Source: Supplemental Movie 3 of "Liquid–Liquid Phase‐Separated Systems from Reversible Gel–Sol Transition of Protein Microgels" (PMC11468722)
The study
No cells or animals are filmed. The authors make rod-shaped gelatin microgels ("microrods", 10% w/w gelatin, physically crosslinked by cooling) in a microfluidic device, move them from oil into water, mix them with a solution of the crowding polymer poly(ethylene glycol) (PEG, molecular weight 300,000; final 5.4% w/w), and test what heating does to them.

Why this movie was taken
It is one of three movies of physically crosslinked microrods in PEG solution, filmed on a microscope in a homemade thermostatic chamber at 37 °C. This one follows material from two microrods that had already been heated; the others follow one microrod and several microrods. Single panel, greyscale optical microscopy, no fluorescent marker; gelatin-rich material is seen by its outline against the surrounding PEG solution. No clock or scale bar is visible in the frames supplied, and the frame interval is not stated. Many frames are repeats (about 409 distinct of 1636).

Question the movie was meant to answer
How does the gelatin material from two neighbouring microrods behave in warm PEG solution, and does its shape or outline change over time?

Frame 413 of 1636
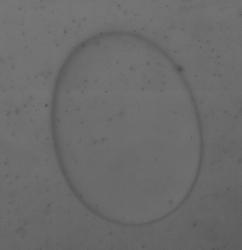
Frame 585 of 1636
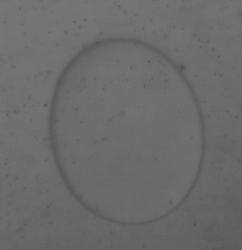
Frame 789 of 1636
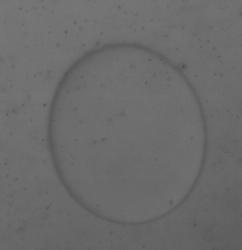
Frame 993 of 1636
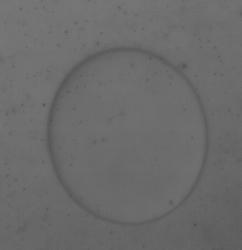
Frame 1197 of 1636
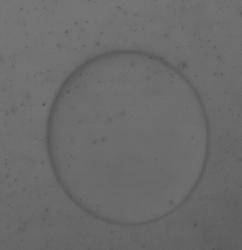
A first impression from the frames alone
The projected area falls less than an axisymmetric, constant-volume liquid drop should allow. Seen: from frame 413 to 1605 the droplet goes from about a third longer than broad to about 5% longer, while the interval changes in the notes add up to an area loss of only about 2–3%. Known geometry: a prolate body of revolution at constant volume loses area as the cube root of its aspect ratio, which predicts about 7–8% here. A fixed image stretch cancels out of this comparison. A rough capsule estimate for frame 1 gives the same mismatch, about 17% expected against about 8% seen. Inference: the third dimension is not following simple rounding. The droplet may be flattened, by settling on the floor or by a shallow chamber, so that it relaxes almost in two dimensions; it may sag while it rounds; or it may take up several percent of its volume as water from the PEG phase. This qualifies the summary's reading that the area loss simply fits thickening, and it matters for any interfacial tension or viscosity taken from the outline.

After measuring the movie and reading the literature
Merging gelatin droplets may sag as they round
As two melted gelatin droplets merge and round up, their outline shrinks less than half as much as a round, constant-volume drop should, probably because the drop sags or spreads on the floor, though its depth was never seen and swelling or tilt may contribute.

No side view, density or tension measurement exists, so the depth of this drop is inferred throughout.

What is seen is clear. When two liquid drops merge and round up at constant volume with a round cross-section, the outline area should fall as the cube root of the aspect ratio. In this one fusion it does not. Between frames 413 and 1605 the aspect ratio falls from 1.335 to 1.052 and the area by 3.2%, against 7.6% expected. From frame 1 the loss is 8.3% against 14.9%. The gap is well above noise and is not a focus effect. The first reader's observation is confirmed.

The cause is less certain. Purely two-dimensional relaxation fits as badly as the prolate rule, and rods and droplets overlap at different depths, so a shallow chamber is unlikely. The best reading is a drop flattened on the floor. All three filmed final droplets, from one, two and four rods, are consistent with this. The single rod, with no partner, gives a disc 12-13% too large, or 8-9% after a swelling allowance, and four rods about 21-27%. A sessile-drop model links these sizes. Small droplets in Fig. 3c show no excess.

Several results weaken a gravity-only story. A same-movie comparison of the four-rod drop with three partly visible neighbours gives diameter ratios of 1.60-1.74; flattening predicts 1.66-1.69, but constant shape predicts 1.59, and two of the six values lie close to it. In Fig. S3iii two visible rods end as a disc several times too large, far beyond weight alone. Wetting, water uptake or unseen rods must act there. The small droplets lose apparent volume, so volume is not conserved in this material. The single rod gains about 20% in apparent volume before it melts, while a rod in Movie 2 grows only slightly.

The reader also missed a rival. The two droplets overlap in projection before fusing, so one may have ridden on the other. A fixed 35-degree tilt fits the movie to 0.16% with one parameter, and the upper rim sharpens with time. Tilt cannot explain the single rod, but may contribute here.

The paper does not discuss any of this and calls the droplets spherical. Gravity flattening of condensates is already known and used to measure tension (PMC10663989). The result is a caution for anyone reading volume or tension from these outlines, and a new case of a known effect.

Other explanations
(a) Out-of-plane tilt, one droplet riding on the other (main cause about 20%; contributor about 45%). For: the circles overlap before fusion, a tilt of about 49 degrees if touching spheres; a fixed 35-degree tilt fits to 0.16% with one parameter, better than a free exponent; the upper-left rim is broader and sharpens from 8 to 6.25 px. Against: it cannot explain the single-rod excess (n=1). The product-over-parents volume, 1.09 (90% range 1.02-1.16), is also weakly against.

(b) Water uptake alone (about 15%). For: the single rod grows about 20% in apparent volume before melting (n=1); Movie 1's disc grows about 1-3% more in area after rounding; Fig. S3iii ends very large. Against: steady uptake with a prolate shape fits nine times worse than the best fit. A slowing uptake would fit better and is not excluded. The clean contour in Movie 2 (right-hand rod) shows only about 2% growth in length and width over frames 400-901.

(c) Purely 2D relaxation in a shallow chamber (about 3%). Against: the 2D law fits as badly as prolate; rods and droplets overlap at different depths. The Methods give a 96-well plate for stills but no chamber depth for the videos.

(d) Focus or segmentation artefact (about 2%). Against: the outline error needed exceeds any measured line-width change.

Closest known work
PMC10663989 (opened, passages only) is the nearest paper: condensates resting on a floor are flattened by gravity above a capillary length, and fitting side views gives surface tension; it quotes 0.1-100 uN/m and cites earlier gravity-deformation work (Ijavi et al., not found by search). Same: gravity flattening of a soft protein-rich drop. Different: static side-on Ddx4 drops, against a top view of fusing gelatin drops in PEG with depth unseen. What is left as new is only the top-view area against aspect-ratio readout in one fusion.
PMC8514506 (not opened; abstract): fusion dynamics of condensates; from the abstract, not this area budget.
PMC11468722 (source, opened): fusion and rounding only.

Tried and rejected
- First single-rod contour was biased outward on one side; a gradient edge gave the same trend.
- Automatic contour of the lower-left rod in Movie 2 jumped to a neighbour and was discarded; line profiles used.
- Prolate, 2D and prolate-plus-steady-growth rejected on fit.
- Focus artefact rejected.
- The earlier idea that one Bond number explains all sizes is withdrawn: the same-movie check is only weakly supportive and Fig. S3iii is far too wide for it.
- Unreliable fits of the right-hand neighbour, and of the top-left one at frame 1501, were not used.

